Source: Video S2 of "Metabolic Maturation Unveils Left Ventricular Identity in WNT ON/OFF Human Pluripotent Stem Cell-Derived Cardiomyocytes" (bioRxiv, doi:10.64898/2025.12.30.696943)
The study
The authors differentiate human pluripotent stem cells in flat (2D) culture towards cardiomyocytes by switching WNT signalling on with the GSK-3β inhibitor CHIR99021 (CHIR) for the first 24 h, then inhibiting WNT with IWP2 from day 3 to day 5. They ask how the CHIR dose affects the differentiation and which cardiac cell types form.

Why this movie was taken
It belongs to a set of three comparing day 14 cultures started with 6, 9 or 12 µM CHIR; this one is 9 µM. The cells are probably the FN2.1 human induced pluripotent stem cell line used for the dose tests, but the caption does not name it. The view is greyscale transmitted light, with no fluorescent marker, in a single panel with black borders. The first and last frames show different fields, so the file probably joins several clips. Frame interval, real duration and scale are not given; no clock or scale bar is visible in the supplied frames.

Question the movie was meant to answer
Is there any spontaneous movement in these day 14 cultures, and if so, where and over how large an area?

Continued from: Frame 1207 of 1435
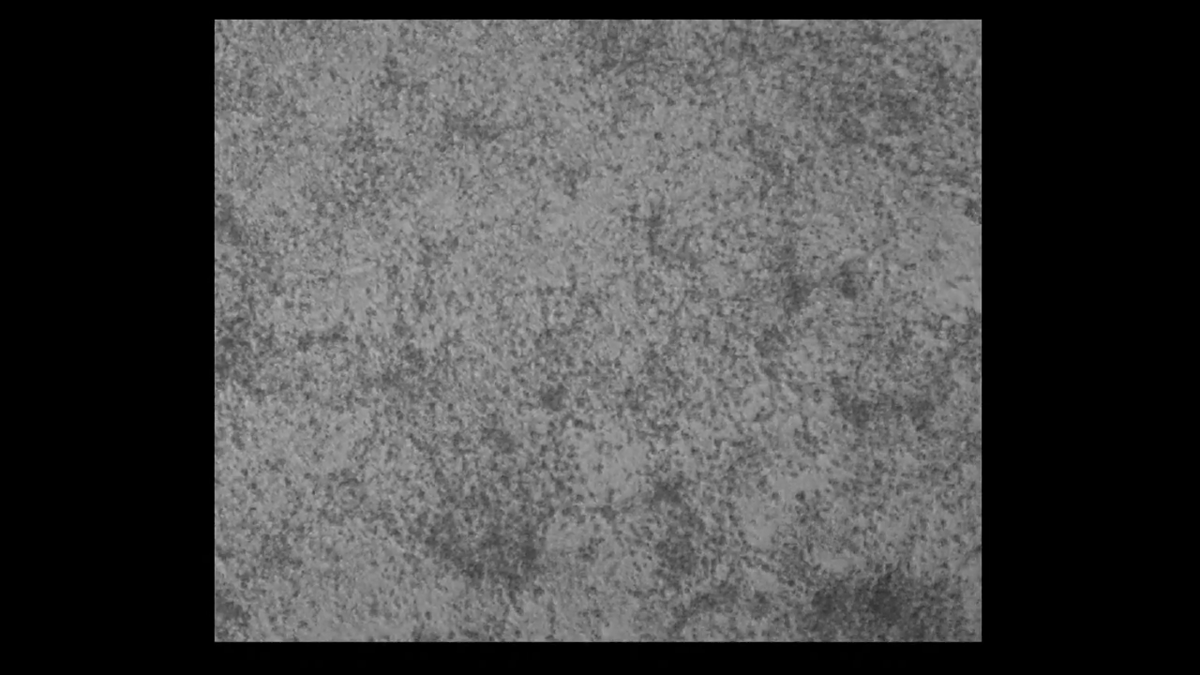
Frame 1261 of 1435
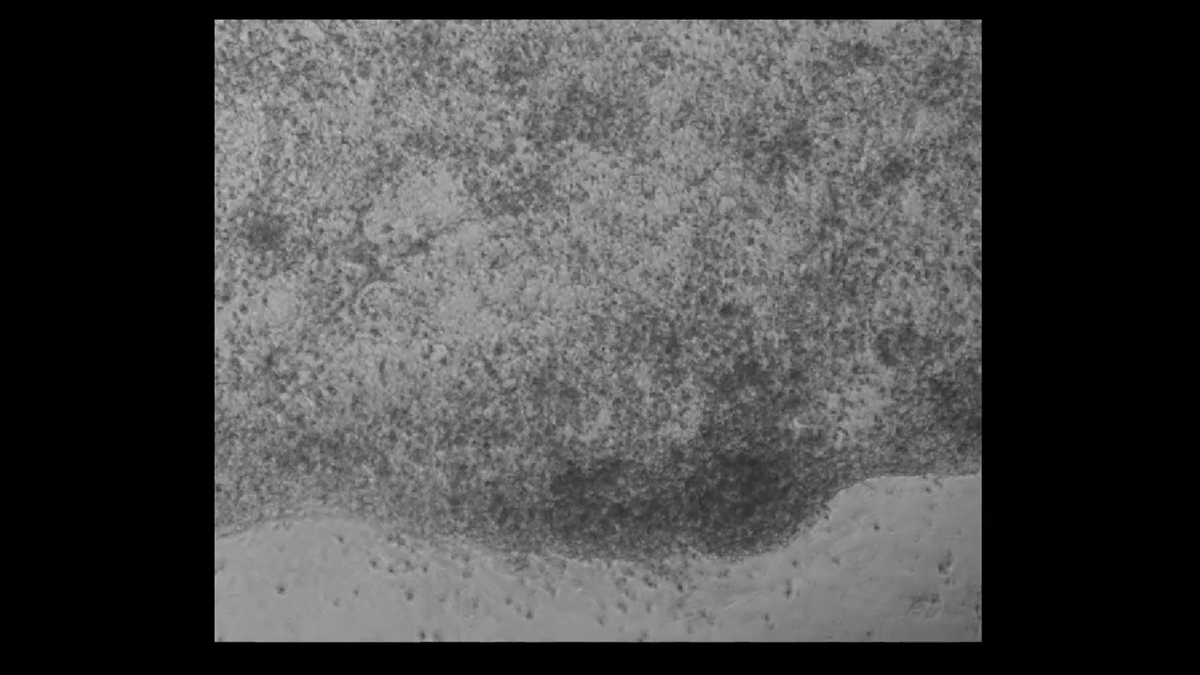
The beating layer reaches its free edge here. On the way, the view crosses a sparsely covered area with compact, rounded aggregates. They may be cells that detached or pulled into balls, and the pause over them is too short to test for a beat. The continuity of earlier fields does not extend across the whole culture.

At the edge, cells are crowded into a thick, bulging mound beside a smooth, nearly cell-free area. As soon as the view settles, the tissue makes a quick movement and recoils, so contraction continues up to the rim. The scattered specks outside provide independent reference points against which the rim's movement can be judged. Actomyosin tension, perhaps helped by repeated beating, may have pulled back a poorly anchored sheet and thickened its rim, though uneven growth could do the same; its formation is not shown.

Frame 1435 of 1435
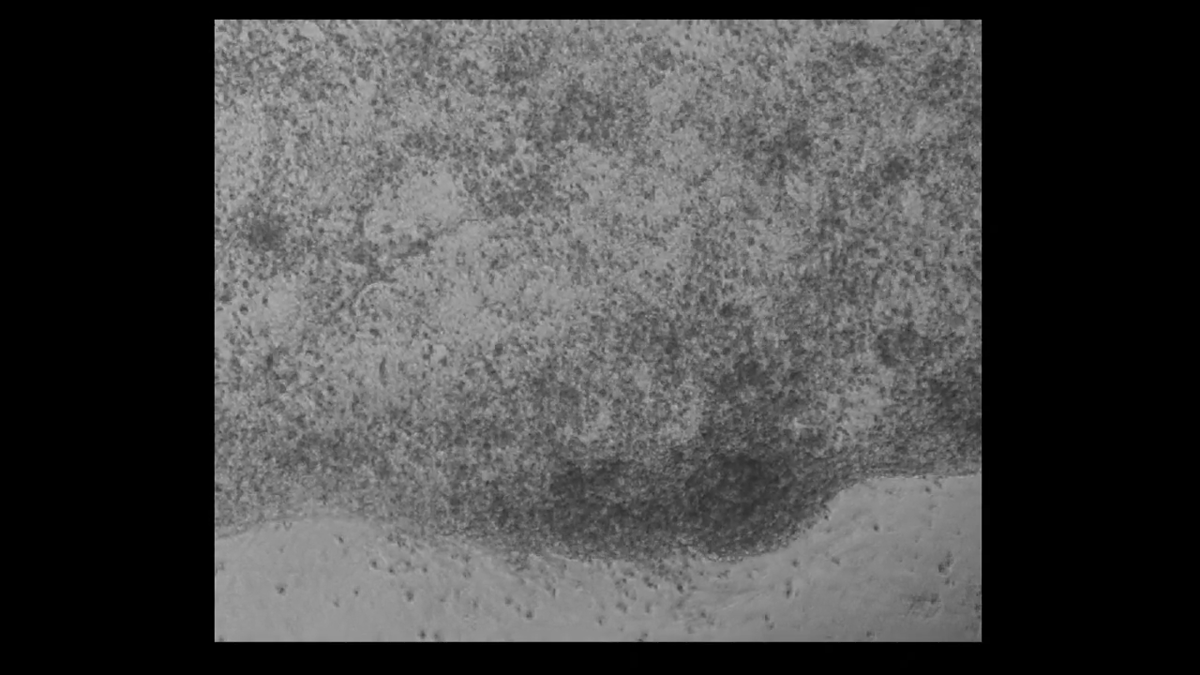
The tissue at the sheet's edge beats nine times in this last still view, about every 19 frames, and the cell-free area proves it. The specks outside stay still at the rhythm of the beat, while the dense rim and the sheet behind it shift by half to one cell spacing and recoil each time. In the quick phase, probably contraction, much of the sheet and the rim are drawn away from the free edge. Tissue deeper in the sheet bunches by a few per cent while tissue nearer the rim stretches, so the rim is probably pulled at least partly by muscle behind it.

Early on, cells across the field soften for about 20 frames and sharpen again. Detail in the cell-free area softens too, and the beats carry on regardless, so this is refocusing.

The answer is therefore clear. Spontaneous, regular beating was present in every field that held still long enough to judge, over nearly the whole field in most and one side in the field with the first mound. With 9 µM CHIR the culture formed widespread working heart muscle, probably electrically coupled. Calcium imaging with a troponin T stain would separate active muscle from dragged tissue.

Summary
By day 14, cells given the 9 µM CHIR pulse formed a mostly confluent sheet of uneven thickness that beats spontaneously. CHIR blocks GSK-3β and stabilises β-catenin, favouring mesoderm; IWP2 later lowers WNT signalling so cardiac progenitors can emerge. The resulting cardiomyocytes probably fire spontaneously, release calcium and shorten through actin and myosin, with gap junctions spreading the beat and neighbours being dragged along.

Each field that held still long enough shows a quick movement and slower recoil about every 19 frames: the first layer (1–175), the compact mound (190–241), the broad patch (280–403), the flatter sheet (430–634), ridges (646–820), clumps (838–961), loose clumps (976–1207) and the thick free edge (1246–1435). Excursions run from a fifth of a cell spacing to nearly two, so the general layout hardly changes. Lasting or single texture changes (near 163, 628, 730–742, 955, 1018–1030 and 1288–1303) are refocusing, the dimming at 148 is illumination, and large common shifts are viewpoint travel.

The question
Yes: these cultures move spontaneously and regularly, at a period of 19.0–19.4 frames (about 94 beats per minute if the file plays at 30 frames per second, which is not stated). Movement covers about 80% of the broad-patch field (301–403) and over 90% of the tissue in the other long still views. The exception is the first mound's field (190–241), where only about a quarter moves, all on the mound's side. It is strongest in the clumped sheet (853–961), in the flat sheet beside the wedge-shaped clump (445–607) and in the ridged sheet (646–820). The microscope is not the cause: specks in the cell-free area at the edge, and the thin strip beside the first mound, stay still while tissue in the same view beats. Regions bunch and stretch by a few per cent, so there is local shortening as well as drag. In the companion movies, I found no rhythmic movement in the still views of the 6 µM culture, while the 12 µM culture beats at a longer period in frames (about 32) with larger excursions in some fields. With one movie per dose and no scale, this is only suggestive. Movement alone cannot say what fraction of cells is muscle.

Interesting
1. Dense mounds and patches move less than thinner tissue near them (frames 190–241 and 301–403). They may be non-cardiac, or muscle too thick and anchored to deform. I am sure of the difference in movement, not of its cause. Image calcium in the same field, then stain troponin T and a stromal marker such as vimentin.

2. The beat has nearly the same period in every field. One pacemaker region may drive the sheet through gap junctions, or several may run at similar rates; pulling between neighbours also synchronises movement. In other sheets, excitation spreads from one region while contraction begins at several sites (PMC7511828). Image voltage at high speed with and without a gap-junction blocker, and again with contraction stopped by blebbistatin.

3. The thick free rim is drawn inward with each beat while the sheet behind it bunches (frames 1265–1435). Repeated pulling may have helped peel back and thicken the edge, but growth could also do so; the movement is clear and the history is a guess. Film its formation with and without blebbistatin, and label dividing cells.

